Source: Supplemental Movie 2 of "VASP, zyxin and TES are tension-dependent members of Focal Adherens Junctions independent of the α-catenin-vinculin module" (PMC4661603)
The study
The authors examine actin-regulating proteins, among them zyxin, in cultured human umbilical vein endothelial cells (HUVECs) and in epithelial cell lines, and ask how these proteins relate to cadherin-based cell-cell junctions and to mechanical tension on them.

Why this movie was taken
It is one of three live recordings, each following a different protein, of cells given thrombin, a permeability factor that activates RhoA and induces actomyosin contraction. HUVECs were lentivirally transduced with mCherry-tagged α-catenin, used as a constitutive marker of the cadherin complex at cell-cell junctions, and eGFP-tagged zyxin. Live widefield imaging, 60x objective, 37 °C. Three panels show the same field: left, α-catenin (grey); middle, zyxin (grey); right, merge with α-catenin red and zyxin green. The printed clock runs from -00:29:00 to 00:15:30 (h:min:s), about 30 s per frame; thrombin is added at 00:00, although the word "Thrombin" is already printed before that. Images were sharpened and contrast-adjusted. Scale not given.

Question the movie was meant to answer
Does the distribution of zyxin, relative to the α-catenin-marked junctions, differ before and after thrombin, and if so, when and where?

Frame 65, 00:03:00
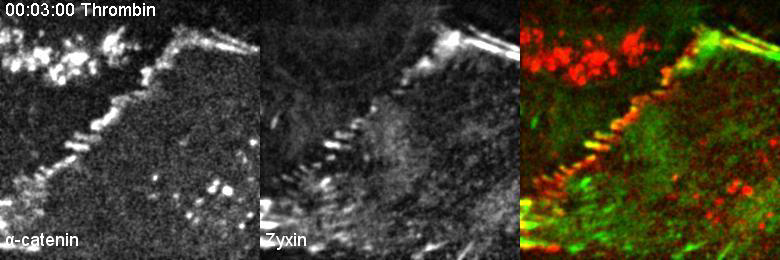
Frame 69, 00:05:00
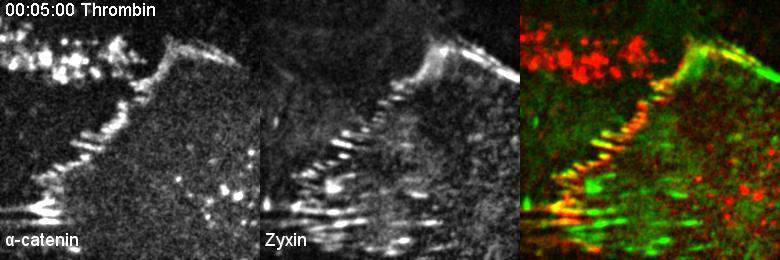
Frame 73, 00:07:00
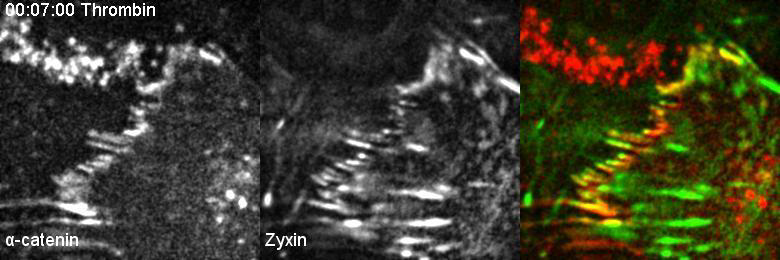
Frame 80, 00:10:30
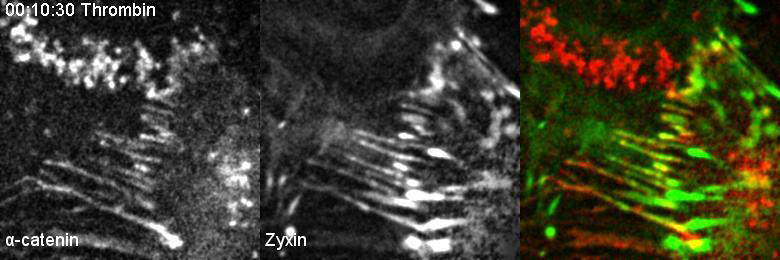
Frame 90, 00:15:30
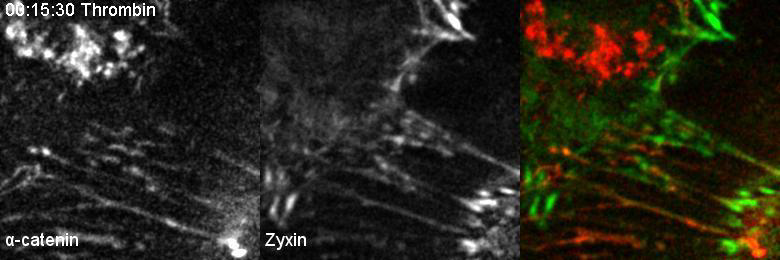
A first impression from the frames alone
Strand shape sorts the zyxin: straight strands carry it, while bent or curved α-catenin tails mostly lack it. Frames: from about 07:00 the straight stubs carry both proteins. The long curved tails behind the lower wedge, and later the bent far ends of the lowest strands, are α-catenin-rich and zyxin-poor in the same frame, and they persist to the end. Knowledge: a loaded free strand pulls straight, while a curved one is slack or held sideways by attachments. Inference: curvature could be a label-free tension readout inside this movie, with zyxin tracking current load and α-catenin tracking only surviving cadherin. This is a better internal control than before versus after, because both strand types share time, cell and exposure.

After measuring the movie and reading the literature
Strand bending does not predict missing zyxin
As two blood-vessel cells are pulled apart, some strands between them hold α-catenin but little zyxin, yet across 170 strand measurements from one field bent strands were no poorer in zyxin than straight ones.

First, what could not be tested: load. This movie has no actin channel, force measurement, laser cut or raw intensity, and it is one field. What can be tested is whether bent strands lack zyxin.

The observation is half right. After thrombin, the wedge-shaped cell pulls away and its junction is drawn into strands. Lower-left α-catenin strands are zyxin-poor: median log2 ratio -1.27 (66 trace-frames) against -0.23 elsewhere (104). But they are no more curved. Across 170 trace-frames ratio and curvature are unrelated (rho 0.03, block interval -0.17 to 0.18), and 35 guided traces, some imperfect, agree (rho 0.01). The test would see a twofold drop in the most bent quarter but not a 1.4-fold one. Bent, poor tails do occur, but the frame-72 tails are nearly straight and the poorest structure, a broad band, is only weakly bent.

One strand, the only one followed, more than doubles in length and stays straight while its ratio falls by about 0.6 log2 units. Neighbouring adhesions keep their zyxin, so bleaching is unlikely. In the Y-27632 zyxin movie, straight α-catenin segments lose over half their zyxin contrast (26.2 to 11.4) while α-catenin falls only from 51.8 to 45.4 and shape hardly changes. Straight therefore does not mean zyxin-rich. The TES movie has one bent, TES-poor remnant that fits the original idea.

Position does better than shape, but only between strands. The ratio rises toward the retracting cell (rho 0.44; 18 of 18 frames; 0.34 without the lower-left region). This is not a gradient along each strand: the far third is poorer in 4 of 10 profiles, the trend reverses within the lower-left region (rho -0.29), and the followed strand began zyxin-richest at its far end. I had inferred a far-end loss and withdraw it. Focal-adhesion overlap, unequal expression, a different kind of structure in the low band, and display processing remain possible contributors.

The source paper shows this field in Fig 3C without discussing the tails. It already reports zyxin leaving while core proteins stay (Fig 4) and no zyxin-α-catenin correlation or linear order inside FAJs. PMC4947187 describes fronts and trailing ends of unevenly pulled junctions. What is left is small: a zyxin-poor strand group in one field, and evidence that curvature is not a usable tension readout here.

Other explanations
1. Curvature reports slack and zyxin reports load (first reader), about 7%. For: some bent, poor tails and the single TES remnant. Against: null correlations, straight tails at frame 72, a straight strand losing zyxin, Movie 5. A drop below about 0.5-1 log2 is not excluded.
2. Zyxin-rich focal adhesions abutting or overlapping strands raise the ratio near the wedge: about 45% as a contributor. Bright adhesions lie at strand ends; flank subtraction removes only part. Against it as sole cause: the near third is not consistently richer.
3. Strands contributed by a neighbour with little zyxin-eGFP, or a different structure: about 25% for the low band. Not testable.
4. Display processing (unsharp mask, background subtraction, contrast): about 10% as main cause. Lower-left zyxin is not clipped (0.6-1.5% of pixels at or below 3). Ratios are in display units.
5. Bleaching: under 5%; neighbour adhesions hold their zyxin.
These overlap and are not exclusive.

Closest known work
PMC4661603 (source, passages and figures opened): same cells and proteins; already reports tension-dependent zyxin at FAJs, its loss while α-catenin/p120 remains, and lack of correlation with α-catenin within FAJs. No strand shape or position analysis.
PMC4947187 (nearest outside paper, passages opened): FAJs pulled unevenly have a front and a trailing end; α-catenin moves to the trailing end and is less mobile there when pacsin2 is present (38.1% vs 65.5% mobile). Same geometry; searched passages do not cover zyxin.
PMC2845098 (passages opened): retracting borders leave finger-like discontinuous junctions at stress-fibre ends.
Abstracts only: PMC5477492, PMC3749209, PMC13575793, PMC4055627. Five searches found no strand-curvature versus zyxin test. Left as new: only a regional, zyxin-poor α-catenin strand population in one field and the negative curvature result.

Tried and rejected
Shape rule: rejected by curvature, end-to-end ratio, quartiles, partial correlations, block resampling and injected effects. My own far-to-near gradient within strands: rejected, far third poorer in 4 of 10 profiles and opposite in 6. Curvature within the lower-left region is weakly positive (rho=0.29, p=0.02) and in the low band 0.24 (p=0.047), opposite to the claim; green adhesions enter these traces, so I do not build on it. Per-frame curvature correlations change sign. Zero clipping and gross bleaching: rejected. p values treat repeated frames as independent and are optimistic. Merge channels were used because they lack printed text and match the grey panels (r=0.97-0.99).

